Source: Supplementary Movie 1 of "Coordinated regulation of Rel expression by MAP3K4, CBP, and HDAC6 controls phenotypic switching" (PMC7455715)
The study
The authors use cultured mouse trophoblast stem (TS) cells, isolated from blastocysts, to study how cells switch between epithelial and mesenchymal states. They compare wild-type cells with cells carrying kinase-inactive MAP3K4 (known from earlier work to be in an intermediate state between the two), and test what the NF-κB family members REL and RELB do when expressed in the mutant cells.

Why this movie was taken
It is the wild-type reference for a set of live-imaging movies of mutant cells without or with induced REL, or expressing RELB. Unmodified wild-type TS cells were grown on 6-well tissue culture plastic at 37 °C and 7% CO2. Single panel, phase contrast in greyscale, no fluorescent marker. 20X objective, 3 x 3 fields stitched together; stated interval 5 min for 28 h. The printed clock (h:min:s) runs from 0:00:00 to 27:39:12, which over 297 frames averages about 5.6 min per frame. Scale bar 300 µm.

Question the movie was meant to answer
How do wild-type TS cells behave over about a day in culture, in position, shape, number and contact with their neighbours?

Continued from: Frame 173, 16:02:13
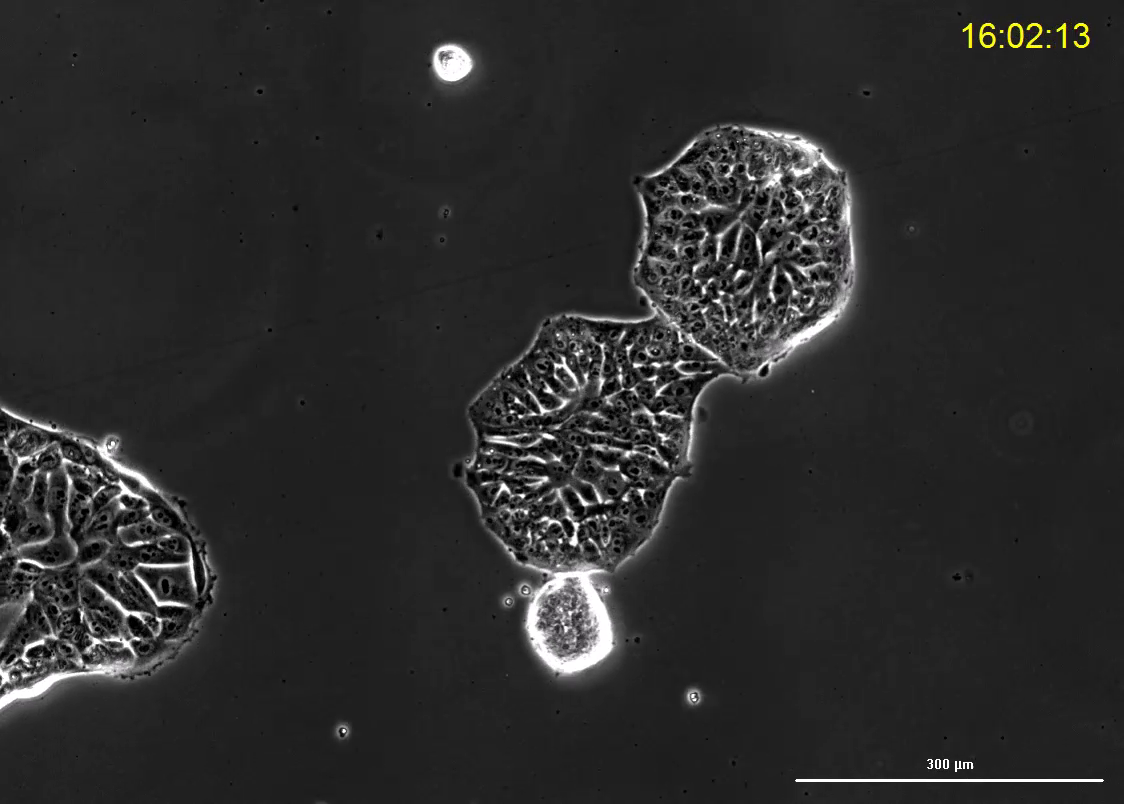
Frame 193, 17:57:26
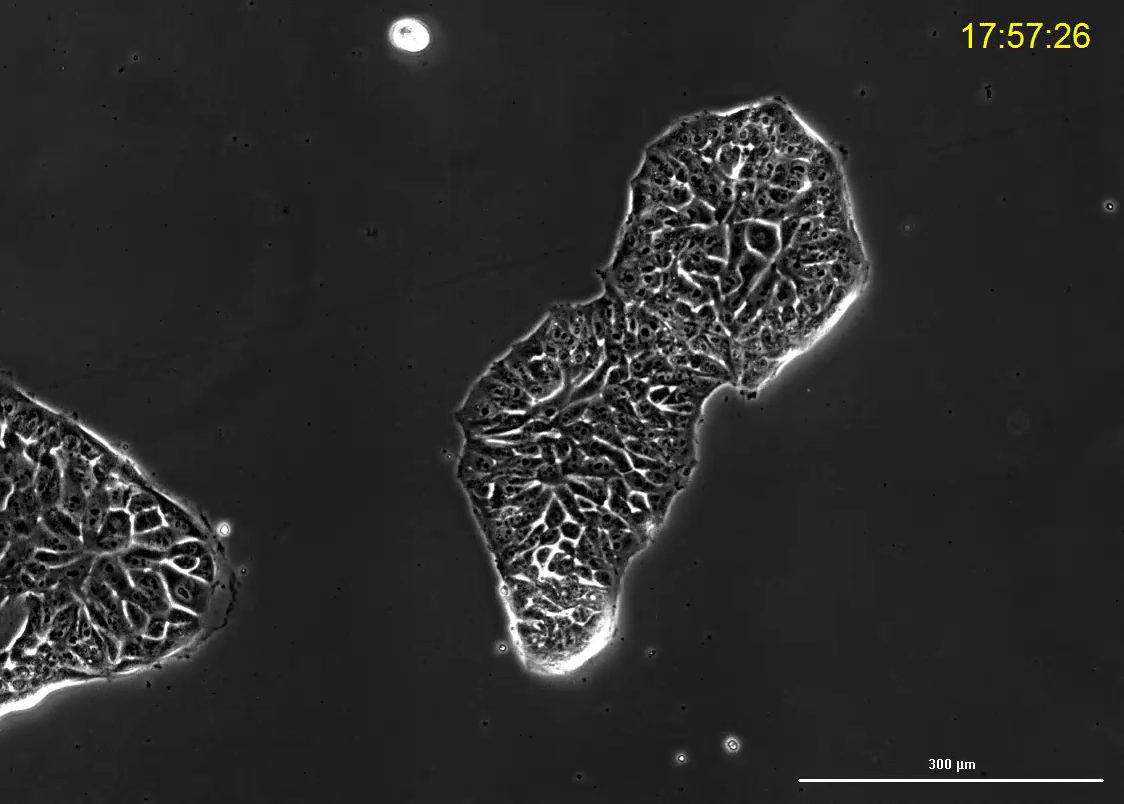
The three smaller TS groups are becoming one continuous epithelium, and the compact cluster finally flattens as it joins. Its contact with the middle colony broadens by about 16:42, their flanks become continuous, and the bright rim between them fades to an uneven seam. The middle colony tapers toward it like a funnel, while the cluster's far end hardly advances. Clefts and cell outlines emerge inside it by 17:57, though one outer side stays bright and tall. Tension through new junctions may be helping it spread, but its own adhesion to the plastic could explain this too.

The older border lengthens from about 100 to 160 µm, and its dividing line becomes hard to trace along most of its length from about 17:00. This strengthens the case for real cohesion, but with no lineage label I cannot show mixing. Cells also fill the notches beside it, and a middle-colony cell not far from the border divides at about 17:11, its daughters staying in the sheet.

The rounder colony widens to about 250 µm, and the large front gains roughly 25 µm behind a thin lamella. No cell leaves any group. The one small bright body that has persisted apart since the start, nearly still until about 11 h, is now moving steadily away over the plastic, still rounded.

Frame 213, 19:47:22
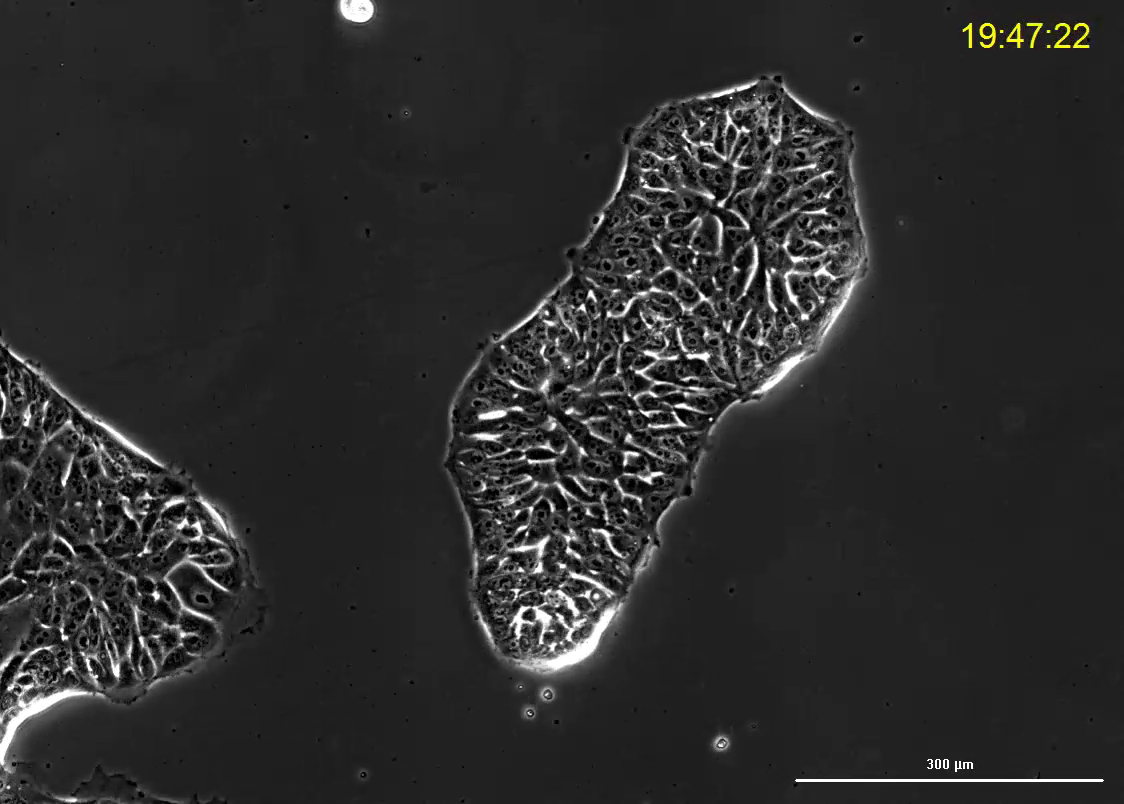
The joined TS groups now behave as one sheet under shared tension, and it reshapes mostly by broadening. Their waist widens steadily from about 160 to 210 µm as the notches on both flanks fill in, and one flank becomes a smooth, shallow arc running across the former boundary. This fits edge tension carried through new junctions while cells fill the concave corners. Two centres of radial clefts remain, one on each side of the join, so the stretching pattern has not merged even though the outline has. The former compact cluster flattens and widens to about 140 µm, but its far end stays tall and barely advances.

Divisions add cells as the sheet broadens: one beside the concave flank at about 18:26 and one in the middle lobe at about 18:55, with another in the large colony at about 19:06. Each mother turns dark and rounded inside a bright ring, then splits.

The large colony's front gains about 20 µm behind a ruffled lamella, and a second lamella opens on its lower flank. An unusually broad cell with a large nucleus spreads just behind the tip. It could be a flattened edge cell or an early giant-like cell, and phase contrast cannot decide. A floating body beside this front drifts off; no attached cell leaves.

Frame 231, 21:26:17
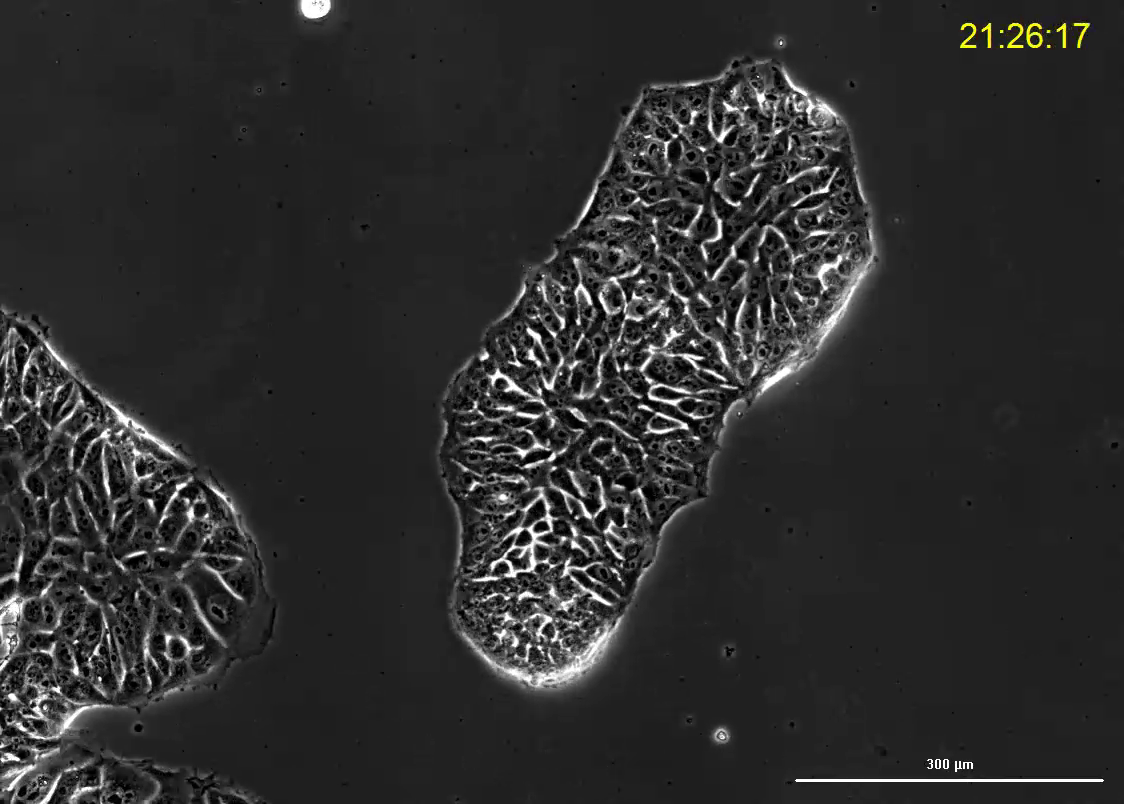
The former compact TS cluster, the last tall part of the joined sheet, now flattens. Its thick rim thins from about 20:05, its interior opens into visible cells and clefts, and it widens from about 145 to 170 µm while its far end advances roughly 15–20 µm. Cells there have probably spread adhesion along the whole margin, so the lag I noted is ending. The join broadens by only 15–20 µm, and both radial centres persist, so the sheet still seems to be pulled from separate regions.

Division is plain inside the stretched sheet: near the join a cell rounds up and splits by about 20:16, and a middle-lobe cell does so by about 21:14. The daughters wedge in beside each other, so new cells are added within the epithelium, not shed from it.

The large colony's front gains about 15 µm and grows blunter as its shoulder fills in. The broad cell advances with its neighbours behind the lamella, so it remains part of the sheet. Below it, another front pushes in from the field edge, and the notch between them closes late by some 50 µm. They may be touching, perhaps as lobes of one colony. No attached cell leaves.

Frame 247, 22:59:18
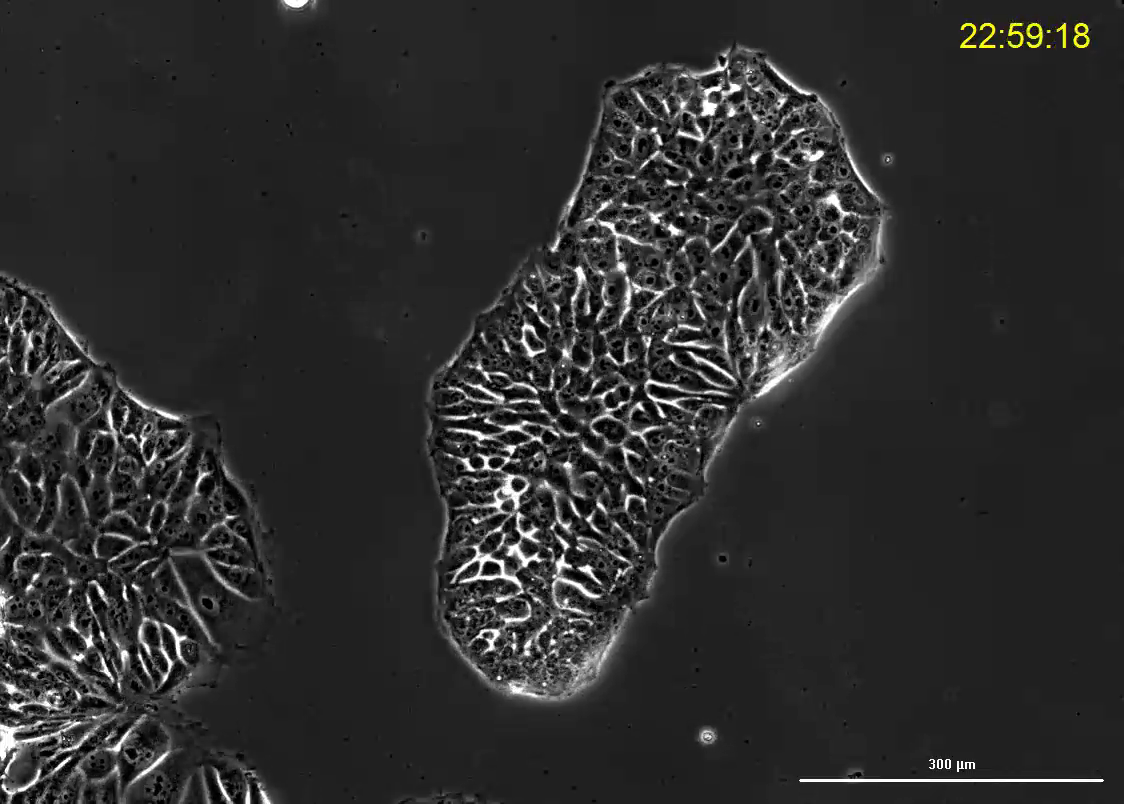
The joined TS sheet is redistributing its internal strain as it spreads. In the upper lobe the radial rosette that I thought persistent breaks up from about 22:12: long clefts shorten, and many cells become polygonal with clearer nuclei. They have probably flattened and exchanged neighbours, relaxing the stretch, while the lobe's outer shoulder advances roughly 20 µm. Cells around the middle centre and at the remaining concave notch stay elongated, so tension is probably still focused there. The former compact cluster gains only 10–15 µm in length and width.

The large colony's notch zips outward by roughly 60–70 µm, and elongated cells fan toward its corner, making the contact I was unsure of more likely a cohesive join. Its upper margin pushes out a new corner by 22:30, and the tip advances about 15 µm.

In the middle lobe one cell is followed through division: it darkens and rounds from about 21:37, a plate crosses it, and two round daughters lie side by side at 21:55. A cell at the outer flank splits at about 22:30, so division itself may help neighbours rearrange. Bright bodies near the upper lobe's edge from 22:12 could be rounded, dying or gap-associated cells. No attached cell leaves.

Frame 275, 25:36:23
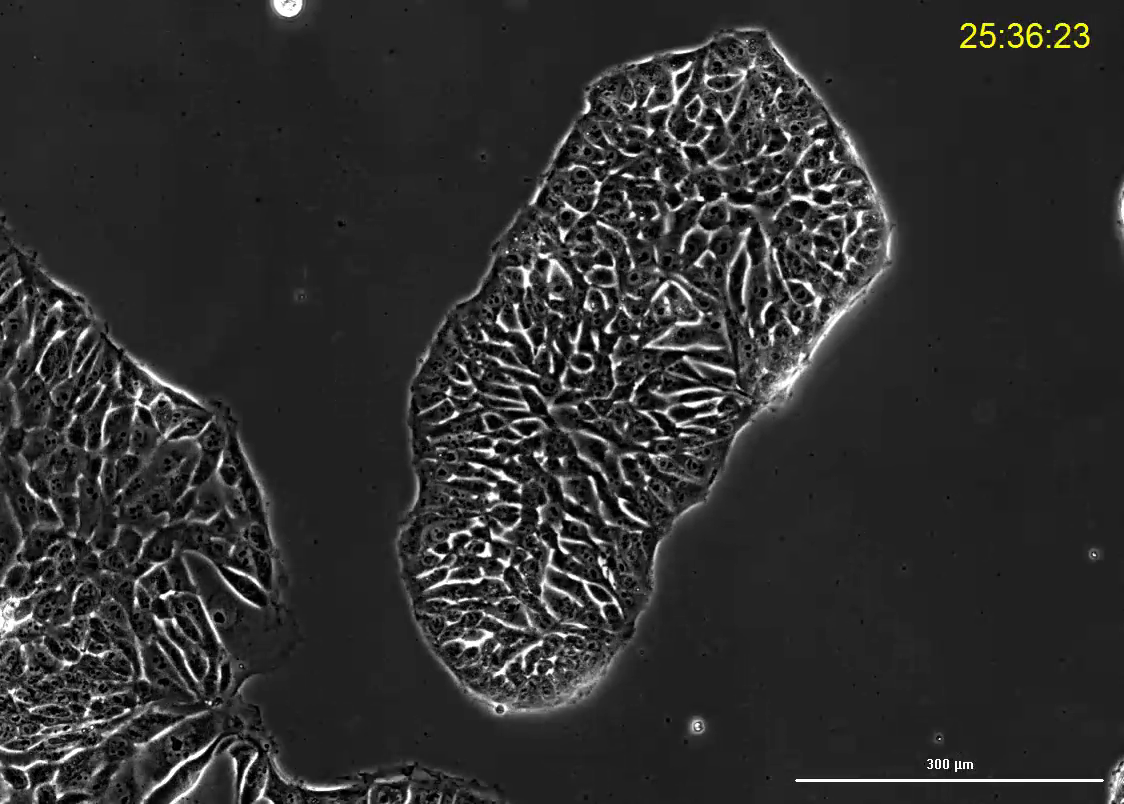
The joined TS sheet is smoothing its outline while its internal tension concentrates on the middle centre. The notch on its outer flank fills by about 35–40 µm, leaving a nearly straight edge across the former boundary. From about 24:14, middle-lobe clefts lengthen into a clear rosette that extends into the former compact cluster as a spine with cells slanting to either side. Both long margins are probably pulling outward through joined neighbours; the cluster's flank gains roughly 25 µm, its far end about 15 µm. The opposite notch also moves outward, but by only 15–20 µm, while the upper lobe stays mostly polygonal, supporting the strain relaxation I proposed there.

Cells divide on both sides of the former boundary, for example at about 23:05 and 23:15 in the middle lobe and 25:30 in the upper lobe, and the daughters stay between their neighbours.

The large colony's upper margin advances roughly 35–55 µm, and the broad cell spreads a wide lamella while staying attached. Its notch moves outward roughly 90 µm as cells from below merge into a continuous edge by 25:36, though a smooth patch there could be a gap or a flat cell.

The bright bodies at the upper lobe's edge were transient. No attached cell leaves.

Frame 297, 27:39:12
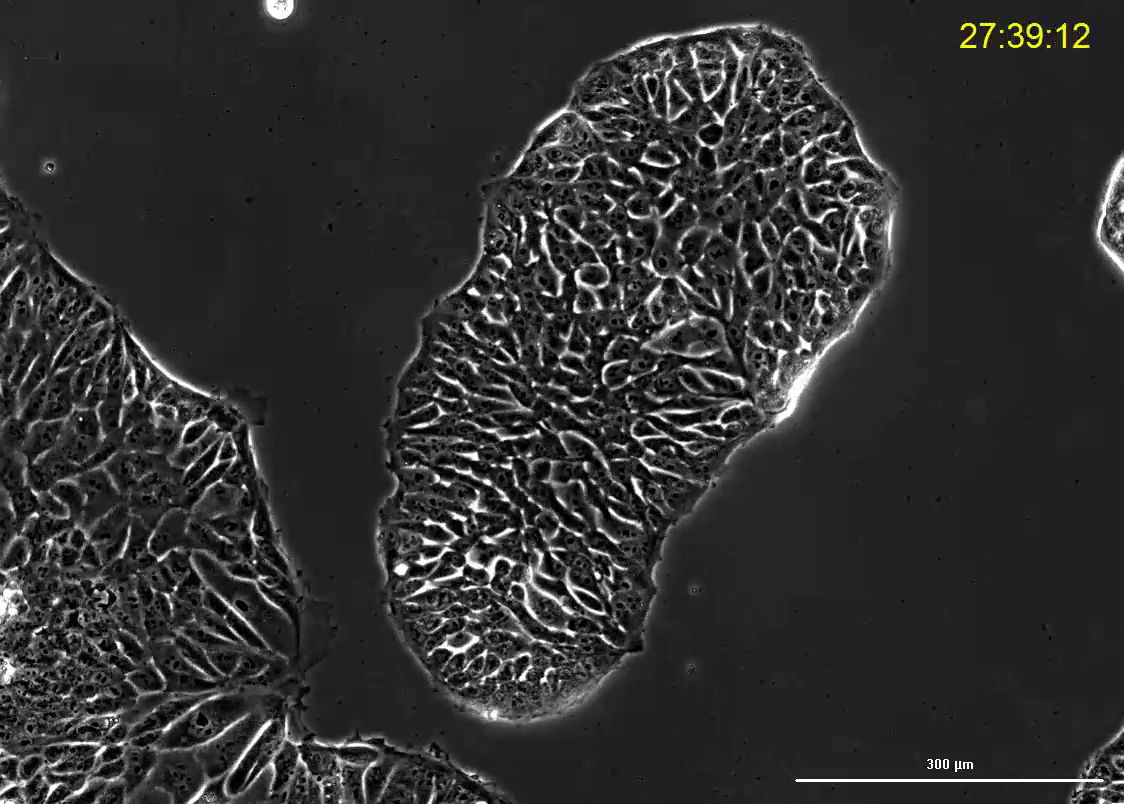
The wild-type TS cells end the movie as they began, cohesive, but the joined sheet is still moving its grips and its strain. The outer flank I described as smoothing is drawn into points again by about 27:00: margin cells near the former boundary push out roughly 30–40 µm, with inward arcs between them. The middle rosette loses its single focus, its clefts becoming shorter and more parallel across the sheet. Long cells beside the opposite notch also shorten, probably because neighbours rearranged and relaxed the pull. The margin next to that notch instead grows thicker and brighter, suggesting cells are taller or contracting there.

One division is legible step by step in the flat upper lobe: the nucleus loses its outline and nucleoli by 26:46, a plate forms, two plates part at about 27:10, and a furrow leaves two bright-ringed daughters by about 27:22. An elongated neighbour of the broad cell in the large colony also divides at about 26:05.

The large colony's tip gains roughly 20 µm behind a broad lamella, narrowing its gap to the sheet. Elongated cells now occupy the smooth patch near its notch, supporting a cohesive join.

Across the movie, smaller islands merged, multiplied and spread collectively, with no attached cell seen leaving.

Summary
Wild-type TS cells work here as an epithelial collective: margin cells probably grip the plastic, and cell contacts carry the pull inward. At 0:00 two islands about 130–150 µm across and one compact cluster sit apart. One island rounds up by 3:25, but by 10:06 both are spreading into polygons with thinner rims. Their grips are temporary, since whole corners withdraw by 13:33 while the sheet stays intact. The two islands touch at 14:35, widen that touch to about 100 µm by 16:02 and form a continuous outline by 19:47. The compact cluster touches at about 15:16 and flattens mainly after joining. Inside, radial rosettes form and break up (the upper from 22:12, the middle by 27:39), probably as cells exchange neighbours and relax strain. Cells divide within the sheet, and their daughters stay there. The merged sheet ends about 740 µm long and covers about 6.5 times the starting area of islands plus cluster, through flattening and division together. After the islands meet it adds roughly 9–12 thousand µm² per hour, nearly steadily. The large colony advances behind broad lamellae, and its notch zips shut.

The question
The movie answers most of it. Position: the groups grow in place. The whole plate drifts by about 75 µm across the field, but relative to marks on the plastic the joined sheet's centre stays within about 10 µm from 14:35 to 27:39 while its area grows about 2.5-fold. Shape and contact: islands spread as sheets (0:00 versus 10:06), meet (14:35), fuse and flatten (21:26), and stay cohesive to 27:39, with no attached cell seen leaving. Individual cells range from compact to polygonal or elongated, but remain beside neighbours. Number: it rises. More than 30 cells can be followed from a dark, rounded mother to paired daughters across the colonies, from 7:43 onward (for example 11:15, 12:24, 21:55 and 27:22). This is a minimum, since tall interiors hide divisions early, and no total count was made, so the split between growth and flattening is not measured. Junctions are inferred, without E-cadherin or actin labelling. This is one field, so the movie provides a baseline but cannot by itself show what MAP3K4 or REL changes; the companion movie of uninduced mutant cells does contain single spindle-shaped cells and spiky colony edges that are not seen here.

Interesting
The compact cluster stayed tall for about 15 h, withdrew its early probes, and flattened after joining a spread neighbour. A smaller bright body that never touched a colony stayed rounded, and after about 11 h moved some 130 µm before leaving the field. Contact may help a group spread, through tension or signalling, but slow adhesion of its own fits too, and the small body may not be healthy. Confidence is low, with one example of each. Compare isolated and contacting clusters, with E-cadherin blocked and by traction microscopy.

Radial rosettes appeared in the islands and later dissolved into polygonal or more parallel cells. This could be outward stretch followed by neighbour exchange, helped by divisions. I am sure of the pattern and moderately sure of the cause. Track labelled nuclei and membranes, cut junctions by laser, and inhibit myosin.

Unusually large cells lie at the large colony's front and inside the merged sheet (27:39). One broad front cell was followed for about 9 h (18:38 to 27:39) without dividing, while a neighbour divided at 26:05. They could be early trophoblast giant cells, which copy DNA without dividing, or simply cells flattened where pull is strong. Confidence is low. Measure DNA content and stain for CDX2 and for giant-cell markers such as PL1 (Prl3d1) after imaging.

